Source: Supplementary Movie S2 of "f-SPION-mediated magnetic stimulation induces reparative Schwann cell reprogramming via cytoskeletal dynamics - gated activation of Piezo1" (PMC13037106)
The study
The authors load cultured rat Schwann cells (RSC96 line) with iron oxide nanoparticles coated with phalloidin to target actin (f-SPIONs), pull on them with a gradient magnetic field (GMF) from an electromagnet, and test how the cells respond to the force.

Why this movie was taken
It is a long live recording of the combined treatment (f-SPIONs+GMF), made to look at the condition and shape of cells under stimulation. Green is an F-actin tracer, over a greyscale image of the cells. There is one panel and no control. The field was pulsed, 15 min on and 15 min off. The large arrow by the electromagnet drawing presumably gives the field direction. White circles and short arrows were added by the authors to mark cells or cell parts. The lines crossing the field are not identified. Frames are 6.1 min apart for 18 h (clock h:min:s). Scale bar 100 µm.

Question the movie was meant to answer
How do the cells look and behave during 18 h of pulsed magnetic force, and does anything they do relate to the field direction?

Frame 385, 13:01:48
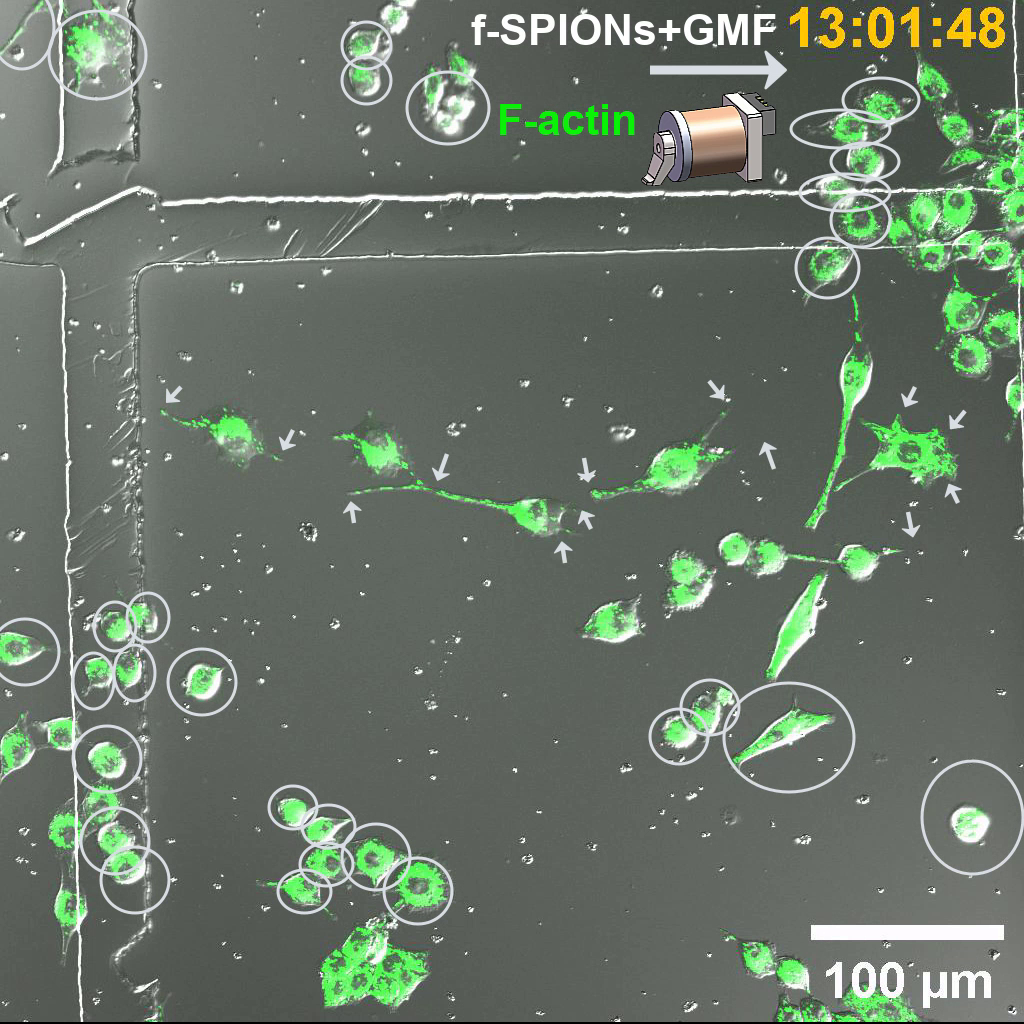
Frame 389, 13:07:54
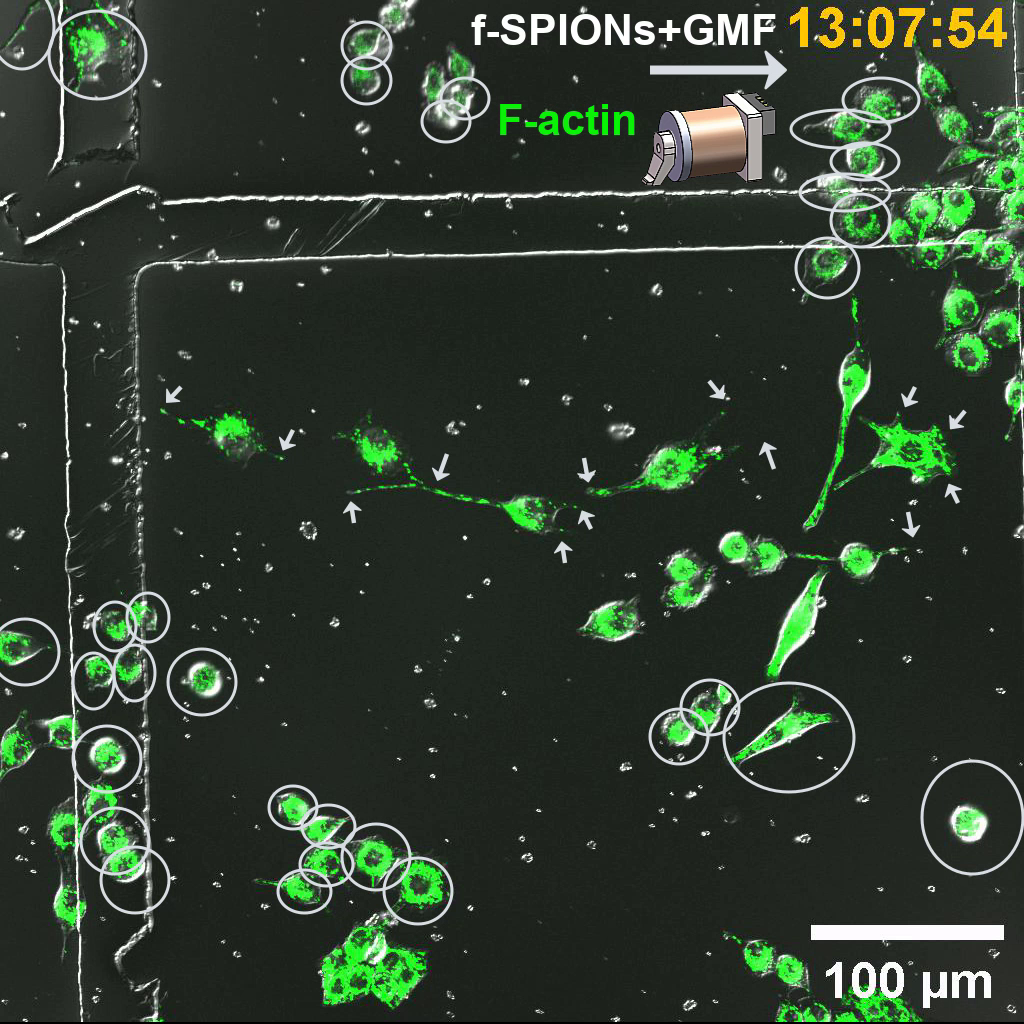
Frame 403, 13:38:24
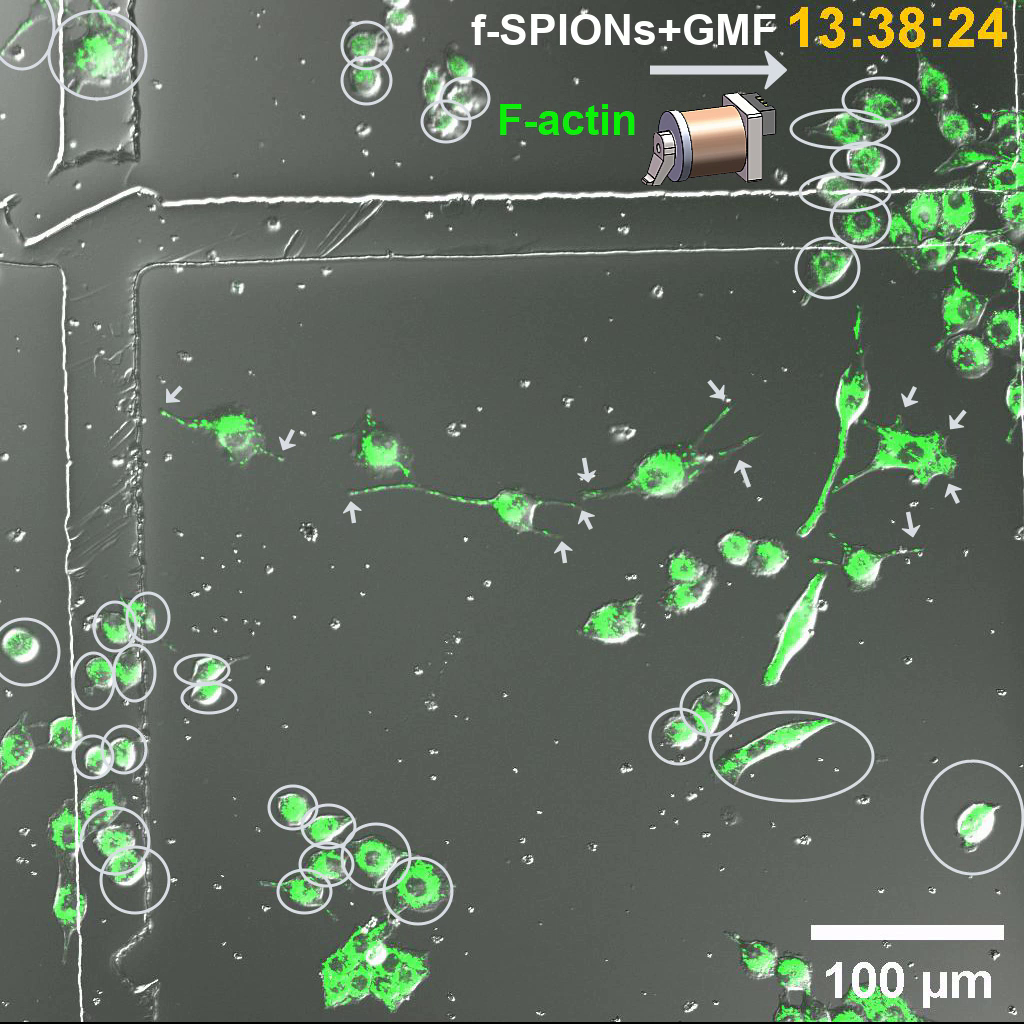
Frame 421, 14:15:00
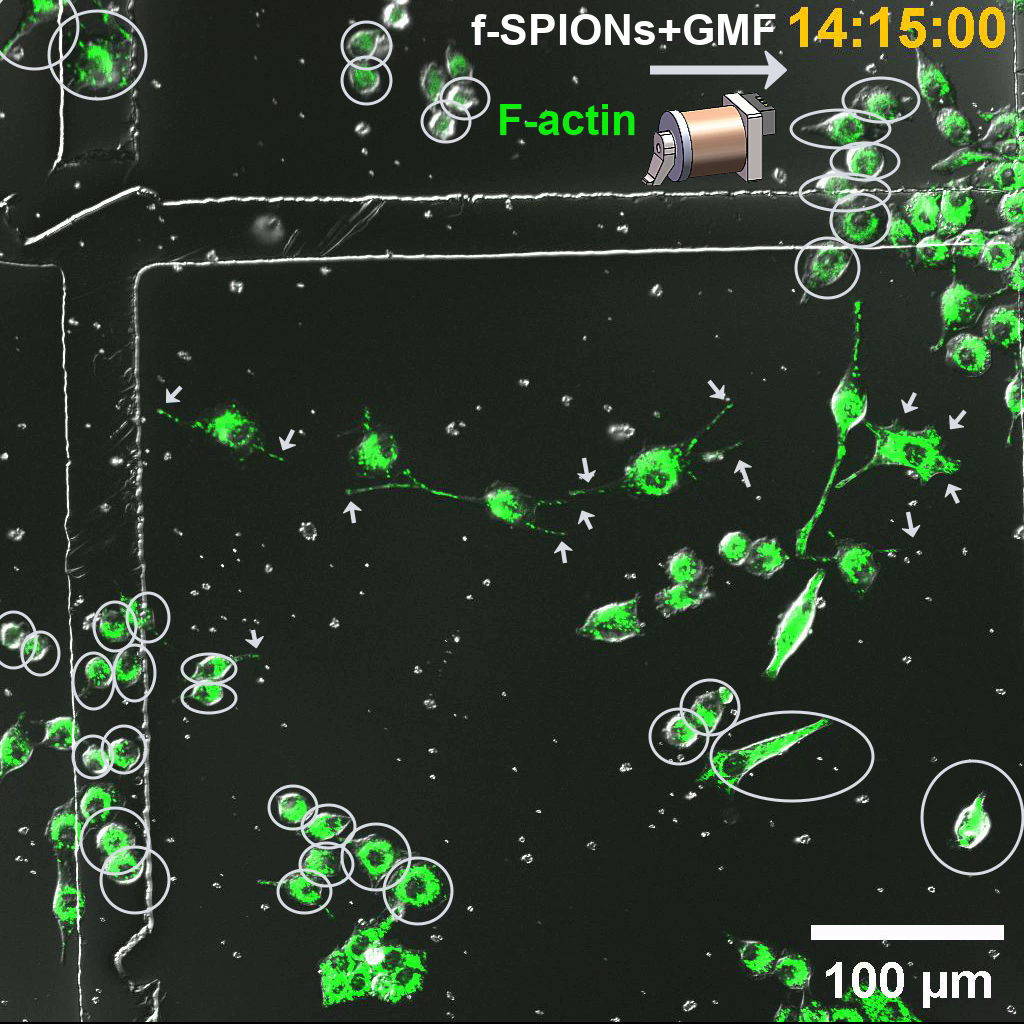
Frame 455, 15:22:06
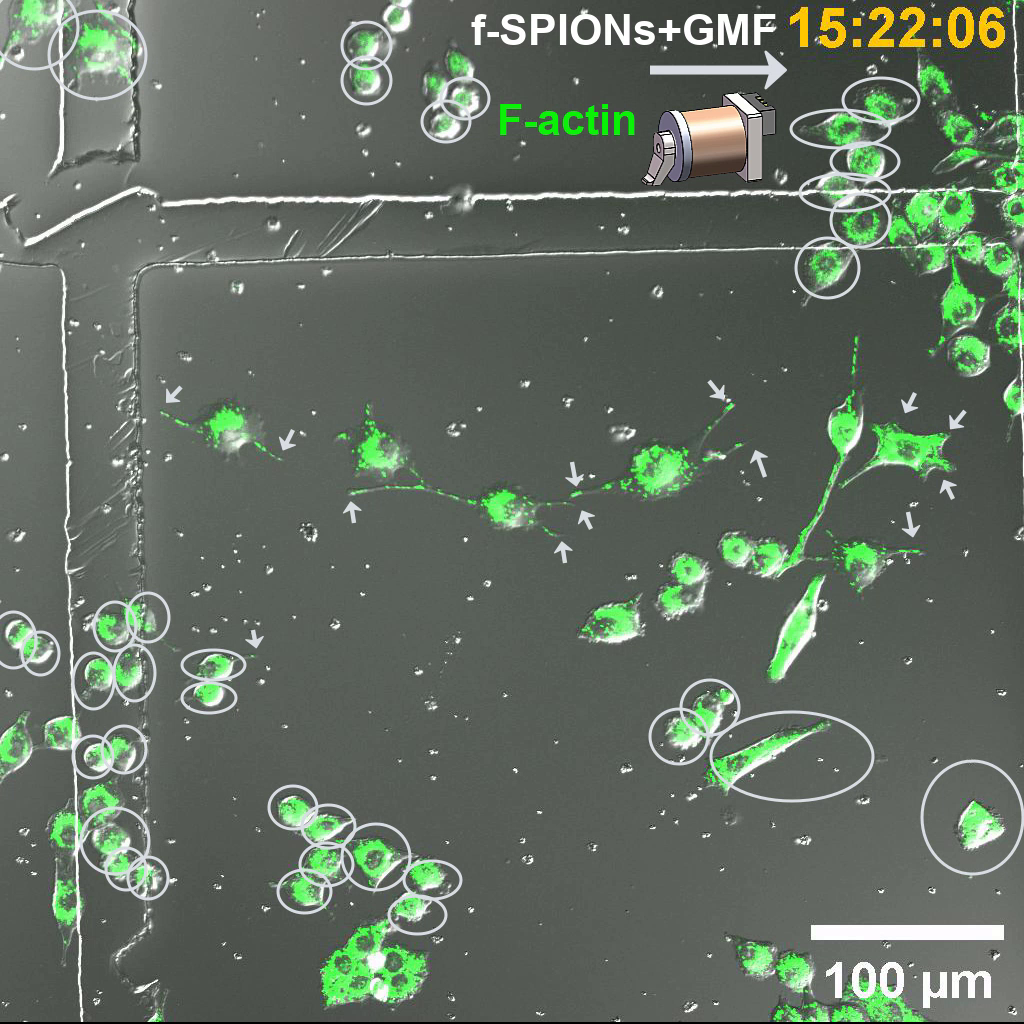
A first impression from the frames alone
Cell failure spreads through one cluster while adjacent cells divide. Seen: one spread cell turns granular at about 12:25, becomes a bright undivided sphere by 13:26 and stays so to 18:00. More neighbours change at 13:56, 15:34-15:46 (lobed, with fragments by 16:04) and 16:59. Cells a few tens of micrometres away divide at 15:09 and 16:29 and respread. The affected cluster is the tightest one and was stable for 12 h. Inference: death is likely, and the sequence suggests neighbour-to-neighbour damage (released contents, pulling through junctions, shared heavy particle load), or independent failures in a stressed patch. The onset after many pulses fits accumulated damage, but light or crowding fits as well.

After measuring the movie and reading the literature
Cells in one tight patch collapse serially
After about 12 hours, five of eight cells in one tight patch collapsed and did not recover while nearby cells divided; the order gives no evidence that one dying cell killed the next, and another cell in a second tight patch collapsed in the same period.

The tests that would decide cause cannot be run here: there is no death marker, no particle map per cell and no long control, and the one test of spread that could be run came out against it.

What is seen holds up. A compact patch of flat Schwann cells has eight visible nuclei at 12:13. From 12:25 to 17:06, five of the eight granulate, contract and round up or bleb: top right (12:25), bottom centre (13:50), right upper (15:34), left corner (16:35), right lower (17:06). None cleaves or respreads by 18:00; the third sheds fragments. A white-signal trace gives four of these onsets within one time point; the fifth is visual only. Cells 25-50 µm away divide and respread. Drift is below a pixel. Death is the natural reading but unproven: a rounded cell elsewhere partly respread after hours, and the last two failures were followed for about an hour.

Two details of the first account fail. The patch was not quiet for 12 h, since two of its cells divided at about 3:30-4:40. And a large flat cell in a second patch, about 260 µm away, collapses at 16:04.

Spread between neighbours is not supported. The order is no more contiguous than random (P=0.27 or 0.79 by contact map; distance P=0.50), one cell failed without visible contact with a failed one, and a survivor sat beside the first sphere throughout. With eight cells the test could not have reached significance, so spread is unproven, not excluded; the third cell's collapse does deform a neighbour that fails 1.5 h later. I favour separate deaths in tightly packed patches under a shared late stress (about 50%). Flat type alone is not enough, as 0 of 3 loosely placed flat cells fail, and probable sisters do not clearly share fate. Light, dye, medium and magnetic load remain inseparable.

The paper does not report this; it cites the movie for high viability and healthy morphology. Its viability is about 98-99% in every group at 12 h, with no lipid peroxidation, and the first failure comes just after that span. This does not contradict those assays. Shared fate without proximity effects (PMC6299096) and contact spread of iron-dependent death (PMC11947162, abstract) are both known. What is left is modest: the last third of a movie offered as evidence of health contains five, probably six, unmentioned apparent deaths.

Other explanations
1. Neighbour-to-neighbour damage (released contents, lipid peroxidation by contact, traction). About 22%. For: failures only in tight patches; A's sphere touches B and C before they fail; C's collapse deforms D, which fails 1.5 h later; contact spread of iron-dependent death is published (PMC11947162, abstract). Against: order test, E, N1, second patch; the paper finds no lipid peroxidation at 12 h. A fast wave (5.5 µm/min in PMC11639682, abstract) does not fit, since cells about 15 µm apart fail 0.5-1.7 h apart.
2. Field-wide light, dye or medium stress with random victims. About 12% as the whole account; also a possible trigger for the best explanation. For: late onset, 178 time points, irregular swings of grey background after about 10 h (cause unknown). Against: concentration in patches while surroundings divide.
3. Accumulated magnetic or particle damage. About 8% as a distinct cause; untestable. For: onset after about 24 cycles. Against: viability equal in all groups at 12 h; particles alone for 24 h, no significant change (Fig. 3d); calculated force only 0.15 pN per cell (Fig. 1e).
4. Mitotic arrest or reversible rounding. About 6%. Against: grains, blebs, fragments, loss of green, no cleavage. For: the lower-right circled cell was a bright sphere from about 8:30 to 13 h, then partly respread.
5. Focus, splice or display artefact: under 2%.

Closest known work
Nearest opened: PMC6299096 (passages): death times of sister cells correlate under cisplatin (rho about 0.64) and proximity does not explain it. Same: local groups can share fate without contact spread. Differs: drug-treated cancer cells, hundreds tracked; here the few probable sisters do not clearly agree.
PMC10588663 (passages): model of apoptotic cells inducing death in neighbours in hair follicle. Differs: tissue, inferred from follicle lengths.
PMC6966689 (passages): iron oxide particles plus 8 T, 15 µs pulses kill liver cancer cells via lysosomes. Differs: far stronger field, intended killing.
Not opened (abstracts only): PMC11947162, ferroptosis spreading by membrane contact, closest to the spread reading; PMC11639682, ferroptotic waves; PMC3312890, neurons dying on contact with corpses; PMC10620154 and PMC11567556, phototoxicity.
Left as new: only that 5 of 8 cells in one patch of this particular preparation fail after 12 h, unreported by the authors.

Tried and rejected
- Contiguity of order by exact enumeration: no support for spread, underpowered, contact map hand-drawn.
- Fisher test cluster versus field: used an assumed 55 other cells and non-independent cells; not relied on.
- Automatic search for persistent bright objects: printed none; visual survey used instead, so scattered small failures elsewhere could be missed.
- 'Flat cell type is vulnerable': weakened, 0 of 3 isolated or loosely placed flat cells fail.
- Top circled cell (about 12:50) looks like a failure but divides. Lower-right sphere partly respreads. Lower-left cell rounding at 17:36 seems to be cleaving at the last frame, outcome unknown.
- Link to single field pulses: field state not shown, not testable.
- Sister analysis: assignments probable only, and they do not clearly favour shared descent.

